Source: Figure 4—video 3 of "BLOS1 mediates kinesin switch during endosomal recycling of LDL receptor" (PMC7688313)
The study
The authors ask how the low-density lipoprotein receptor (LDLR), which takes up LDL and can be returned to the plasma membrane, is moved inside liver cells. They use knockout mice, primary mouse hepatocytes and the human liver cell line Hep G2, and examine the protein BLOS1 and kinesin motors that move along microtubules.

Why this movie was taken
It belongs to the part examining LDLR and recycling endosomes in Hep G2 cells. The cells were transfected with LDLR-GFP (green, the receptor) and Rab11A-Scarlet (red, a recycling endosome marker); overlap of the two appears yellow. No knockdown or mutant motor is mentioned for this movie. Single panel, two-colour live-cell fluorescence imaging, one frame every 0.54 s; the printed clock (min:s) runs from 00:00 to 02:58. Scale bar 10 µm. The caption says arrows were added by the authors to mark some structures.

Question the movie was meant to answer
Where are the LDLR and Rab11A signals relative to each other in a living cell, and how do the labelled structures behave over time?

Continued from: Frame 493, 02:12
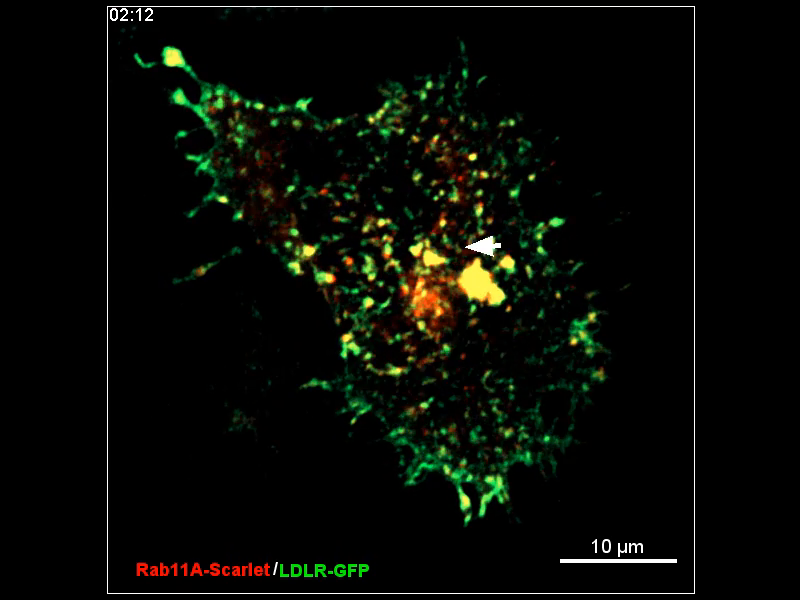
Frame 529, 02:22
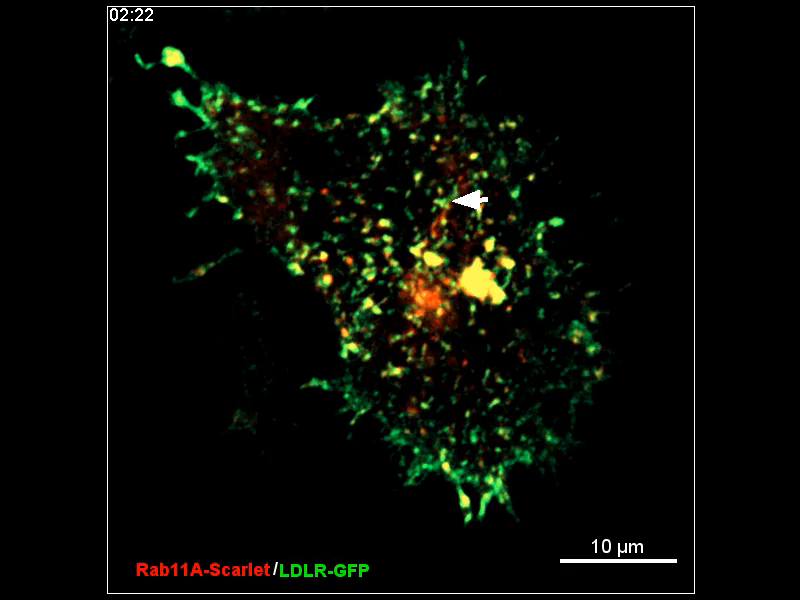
A carrier now moves outward from the place arrowed at 02:12, away from the central Rab11A cluster, then stops. It covers about 2.2 µm by 02:14 (roughly 1.4 µm/s) and another 1.5 µm by 02:16. It slows to a halt by 02:17 and slips back about 0.5 µm by 02:20. This run, from about 5.5 to 9 µm from the cluster, favours a kinesin that then detached or met resistance; no delivery to the surface is seen.

The carrier is faint at first but clearly holds both markers by 02:13 to 02:14, with LDLR at its leading end and Rab11A behind. At 02:14 it passes close beside a stationary double-labelled endosome that already bore Rab11A-rich strands at 02:12, and then stops next to other LDLR-bearing endosomes. From about 02:19 a Rab11A-rich strand brightens around that stationary endosome and reaches out to the stalled carrier. Because the strand belongs to an endosome that was there beforehand, two endosomes lying along one track are likelier than a single tubule with sorted domains, although the two now touch and could exchange membrane.

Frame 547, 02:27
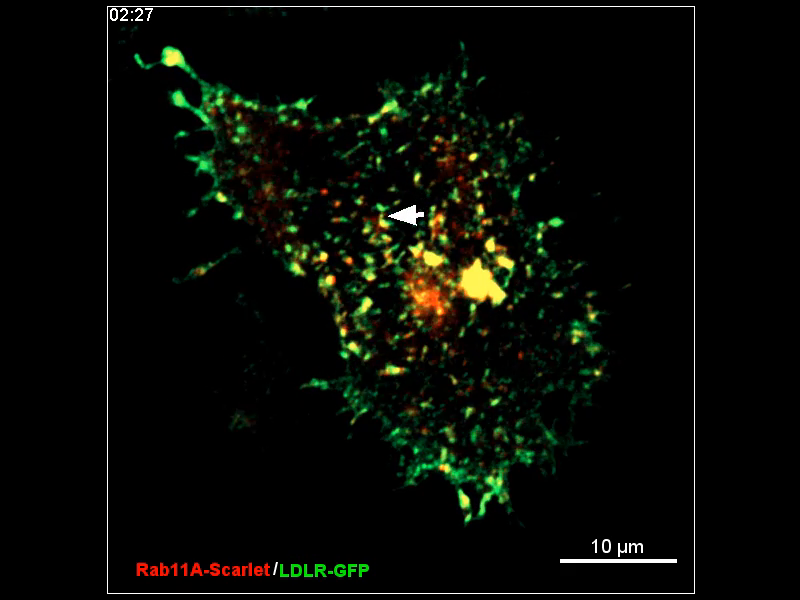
The stalled endosome re-engages transport, and it departs while the Rab11A-rich strand stays with the stationary endosome behind it. This favours two separate endosomes that had lain along one track, although a brief exchange of membrane, or a sorting tubule that divided, cannot be excluded; no thinning neck is resolved. The departing carrier is not purely LDLR: Rab11A is clear along its leading part by 02:24 to 02:25, consistent with a recycling endosome.

It stays put until about 02:23, then covers about 6 µm in some 4 s, reaching near 2 µm/s in its first seconds, with its long axis following the path, so a microtubule motor is likely. The course first runs sideways toward the large protrusion, about 8.5 µm from the central cluster, then bends slightly inward to about 7.5 µm. This is lateral redistribution, so neither kinesin nor dynein can be assigned.

By 02:27 it merges visually with double-labelled endosomes, one already there at 02:22. Docking is possible, but overlap fits equally well. The central cluster stays anchored.

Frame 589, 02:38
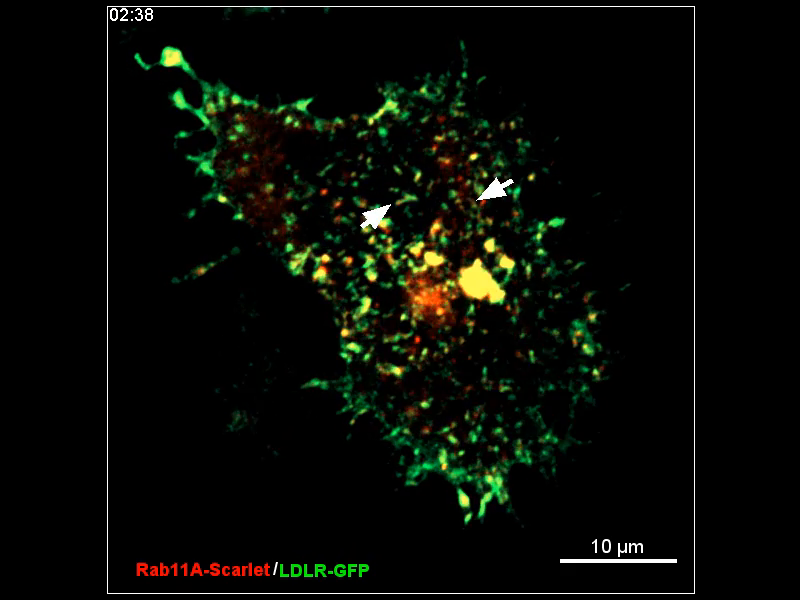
A Rab11A endosome travels outward from near the central Rab11A cluster, then turns along the cell toward the large protrusion. The arrowed carrier lies about 5.5 µm from the cluster at 02:31 and reaches roughly 8.5 µm by 02:38. Its 7 µm path includes runs near 1 µm/s and a stop around 02:35 to 02:36. The early outward leg favours kinesin; the lateral turn could be a curved microtubule or a change of track. Rab11A dominates when it is picked out, but LDLR is visible on it by 02:32, so it probably carries receptor for most of the run. While it is stopped, Rab11A sits at its outer end and LDLR behind; because nothing is moving, this is not a capture delay, and the carrier may have distinct domains or be two linked endosomes.

Farther out, a slender LDLR tubule with little visible Rab11A slides about 3.5 µm along its own axis from 02:27 to 02:31, at about 1 µm/s, then stalls. Some receptor therefore probably moves in carriers with little Rab11A. The second arrow marks a Rab11A-rich spot on the other side, whose direction is not yet known. No surface delivery is seen, and the cluster stays anchored.

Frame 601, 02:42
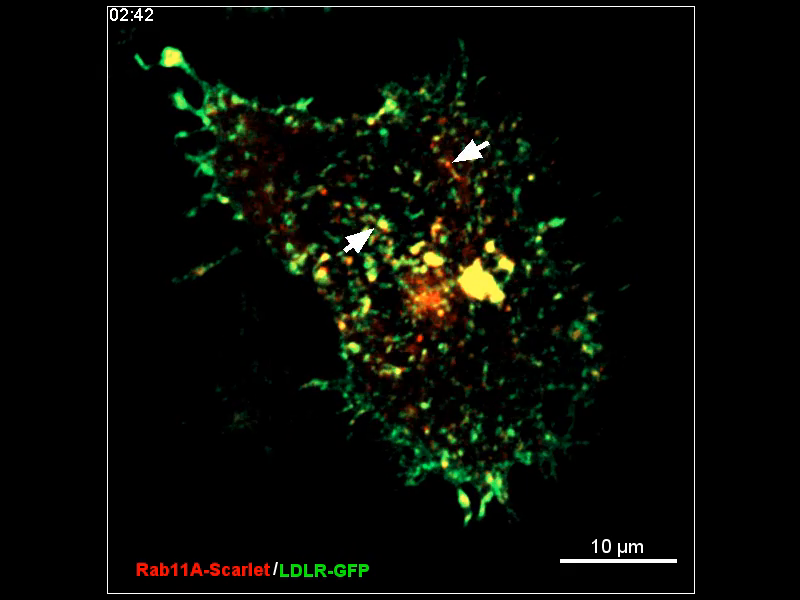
Recycling carriers now run in opposite senses at once, so the cell's tracks and motors serve both directions together. The LDLR- and Rab11A-bearing carrier followed at 02:38 ends its outward phase and slides about 2.5 µm obliquely inward, from roughly 8.5 to 7.5 µm from the central Rab11A cluster, near 1 µm/s, with Rab11A leading and LDLR trailing. This favours dynein if the cluster marks the microtubule-organising centre. By 02:40 it reaches a double-labelled endosome that was already there and is no longer distinct; it may have docked or fused, but overlap remains possible.

At the same moment this endosome puts out an LDLR-rich tubule of about 2 µm with almost no Rab11A. By 02:41 the tubule is separate, and by 02:42 it has moved more than 1 µm away from the cluster. This looks like the release of a receptor carrier from a recycling endosome, although a separate tubule that had been lying against it would look the same.

The Rab11A-rich membrane under the second arrow, with little visible LDLR, advances about 4 µm toward the concave margin at just over 1 µm/s, probably by kinesin. It ends as a streak against another Rab11A-rich spot present since 02:38, so contact between recycling endosomes is plausible. It is still well inside the margin, so no delivery is shown.

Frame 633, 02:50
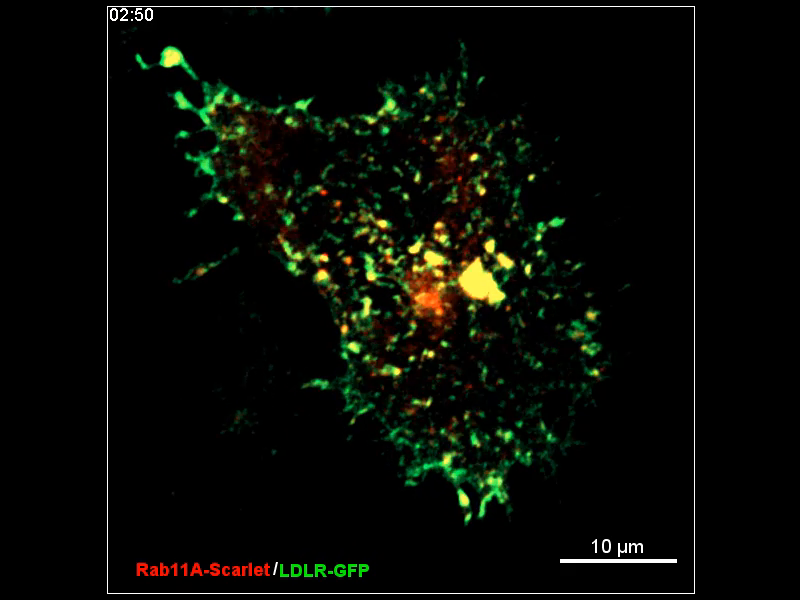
The LDLR- and Rab11A-bearing carrier passes its apparent docking partner and heads for the recycling hub, while another carrier reaches the cell margin. By 02:43 the inward carrier is a slender, Rab11A-rich membrane about 2 µm closer to the central Rab11A cluster, roughly 5.5 µm away, moving near 2 µm/s. The compact double-labelled endosome stays behind, so their meeting at 02:40 to 02:42 was probably brief contact or overlap. By 02:45 the carrier is lost near the bright endosomes above the cluster; entry into the hub is not shown. The LDLR-rich tubule runs on outward until about 02:43, then is lost among neighbours.

The outward membrane slips past a pair of stationary endosomes at 02:43 to 02:44 and emerges thin, with LDLR and weaker Rab11A. It covers about 5.5 µm by 02:45, near 1.5 µm/s, which favours kinesin, and reaches the edge of an LDLR-rich swelling at the concave margin. Both markers brighten there at 02:45 and return to the earlier level within about a second. This is the best candidate so far for arrival at the surface, but crowding leaves identity uncertain, and fusion followed by dispersal, onward movement or loss of focus would all look like this. Elsewhere, endosomes mostly shift locally, and the cluster stays anchored.

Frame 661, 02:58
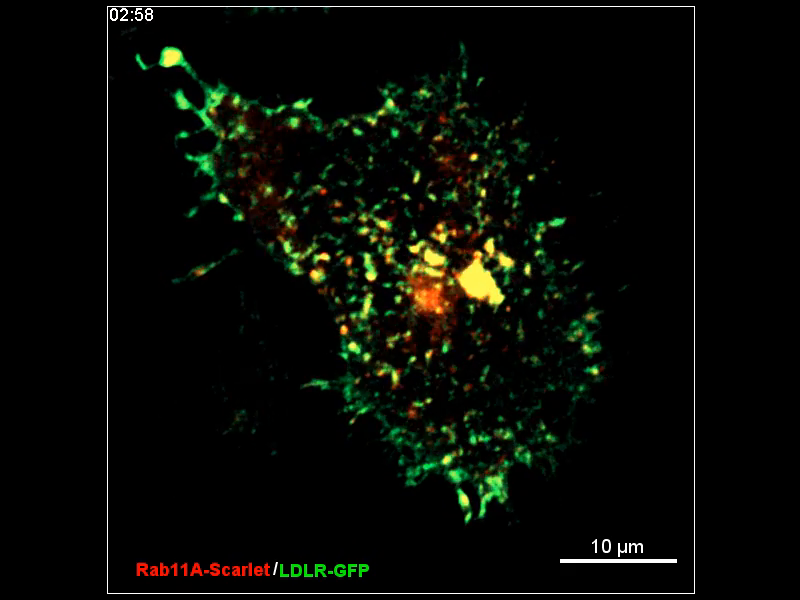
Most endosomes are paused, as they have been throughout, and no long run can be followed with confidence here. Brief flickers of moving membrane are about as frequent as in earlier intervals, so this is the usual state and not a slowdown. Rab11A-rich spots at the cell edge, beside the central cluster and below the concave margin stay in place, probably tethered or with motors disengaged, while smaller LDLR-bearing endosomes around them shift locally.

A Rab11A-rich spot appears against the tip of the large double-labelled body at 02:52. Within a second the body has a knob reaching about 1 µm out to it that carries both markers; the spot stays on the knob and is no longer distinct by 02:57. A membrane may be budding from the body under Rab11A, or a recycling endosome may be fusing with it, but a focus change fits too. The central Rab11A cluster stays anchored while its internal pattern shifts.

Across the movie, LDLR and Rab11A overlap only partly. Some carriers hold both and move outward, inward and sideways, which supports LDLR passing through recycling endosomes. One carrier reached the margin at 02:45, but insertion into the surface was never directly seen, and the motors remain inferred.

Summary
Liver cells return internalised LDLR to the surface partly through Rab11A recycling endosomes (PMC9305350), which motors carry along microtubules. Throughout this movie LDLR marks the cell margin and many cytoplasmic puncta, and about half of the puncta also carry Rab11A. A Rab11A-rich, LDLR-poor cluster stays anchored near the cell centre, probably the pericentriolar recycling compartment.

At any moment most endosomes shift only locally, and some make brief directed runs, mostly at 1–2 µm/s and at times near 3 µm/s, too fast and persistent for diffusion. Carriers with both markers move outward (00:14–00:16, 00:50–00:52), inward (00:40–00:43, 02:38–02:43) and sideways (02:22–02:27). The outward carriers of 00:14 and 00:47 appear to start at the cluster's edge. Carriers often stop against other endosomes and then part from them (00:55–01:08, 02:40–02:43). LDLR-rich carriers with little Rab11A also move (01:15–01:18, 02:27–02:31, 02:40–02:43), as do Rab11A-rich membranes with little LDLR, so the two pools overlap without being identical. Neither motors nor microtubules are labelled.

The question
The movie answers the question partly. LDLR and Rab11A overlap only in part: some 50–60% of LDLR puncta have a Rab11A punctum within about 0.3 µm, and about 80% of Rab11A puncta have LDLR nearby, against 10–18% by chance, with no marked change over three minutes. These values depend on display brightness and threshold. The two signals also travel together, best at 00:14–00:16, 00:50–00:52 and 02:38–02:40, which supports LDLR passing through recycling endosomes.

It does not prove delivery to the plasma membrane. The best candidate reached an LDLR-rich swelling at the margin at 02:45, where both signals rose and faded within about a second; fusion, onward movement or loss of focus could explain that. Both proteins are overexpressed, and the large bright bodies are saturated. The movie alone cannot identify the motor or the role of BLOS1.

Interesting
1. The central Rab11A cluster holds little LDLR, yet carriers appear to leave it (00:14–00:16, 00:47–00:50). Receptor may pass through quickly, or recycle mostly from peripheral endosomes. I am confident of the low LDLR relative to Rab11A, but not of the cause. Photoactivating LDLR at the surface or in the cluster, with a centrosome marker, would measure its transit.

2. Meetings between endosomes may be where receptor and Rab11A are sorted. One carrier touched three endosomes in turn and parted from each (00:55–01:08), and a double-labelled endosome met by another carrier put out an LDLR-rich tubule that moved away (02:40–02:43). This resembles the kiss-and-run exchange of Rab11 vesicles in other systems (PMC9359993), but overlap along shared tracks is also possible. My confidence in the contacts is moderate, and in exchange low. Faster simultaneous two-colour super-resolution imaging, with and without fission machinery such as EHD1, would test it.

3. Swellings at protrusion tips keep LDLR from 00:00 to 02:58, while their Rab11A signal falls by about 30%. They could be sites where recycling endosomes gather for exocytosis, or membrane trapped by overexpression; the fall could be loss of Rab11A or local focus change. Their persistence is clear, but their function is a guess. Endogenously tagged proteins and a pH-sensitive tag on the LDLR ectodomain imaged by TIRF would test for local insertion.

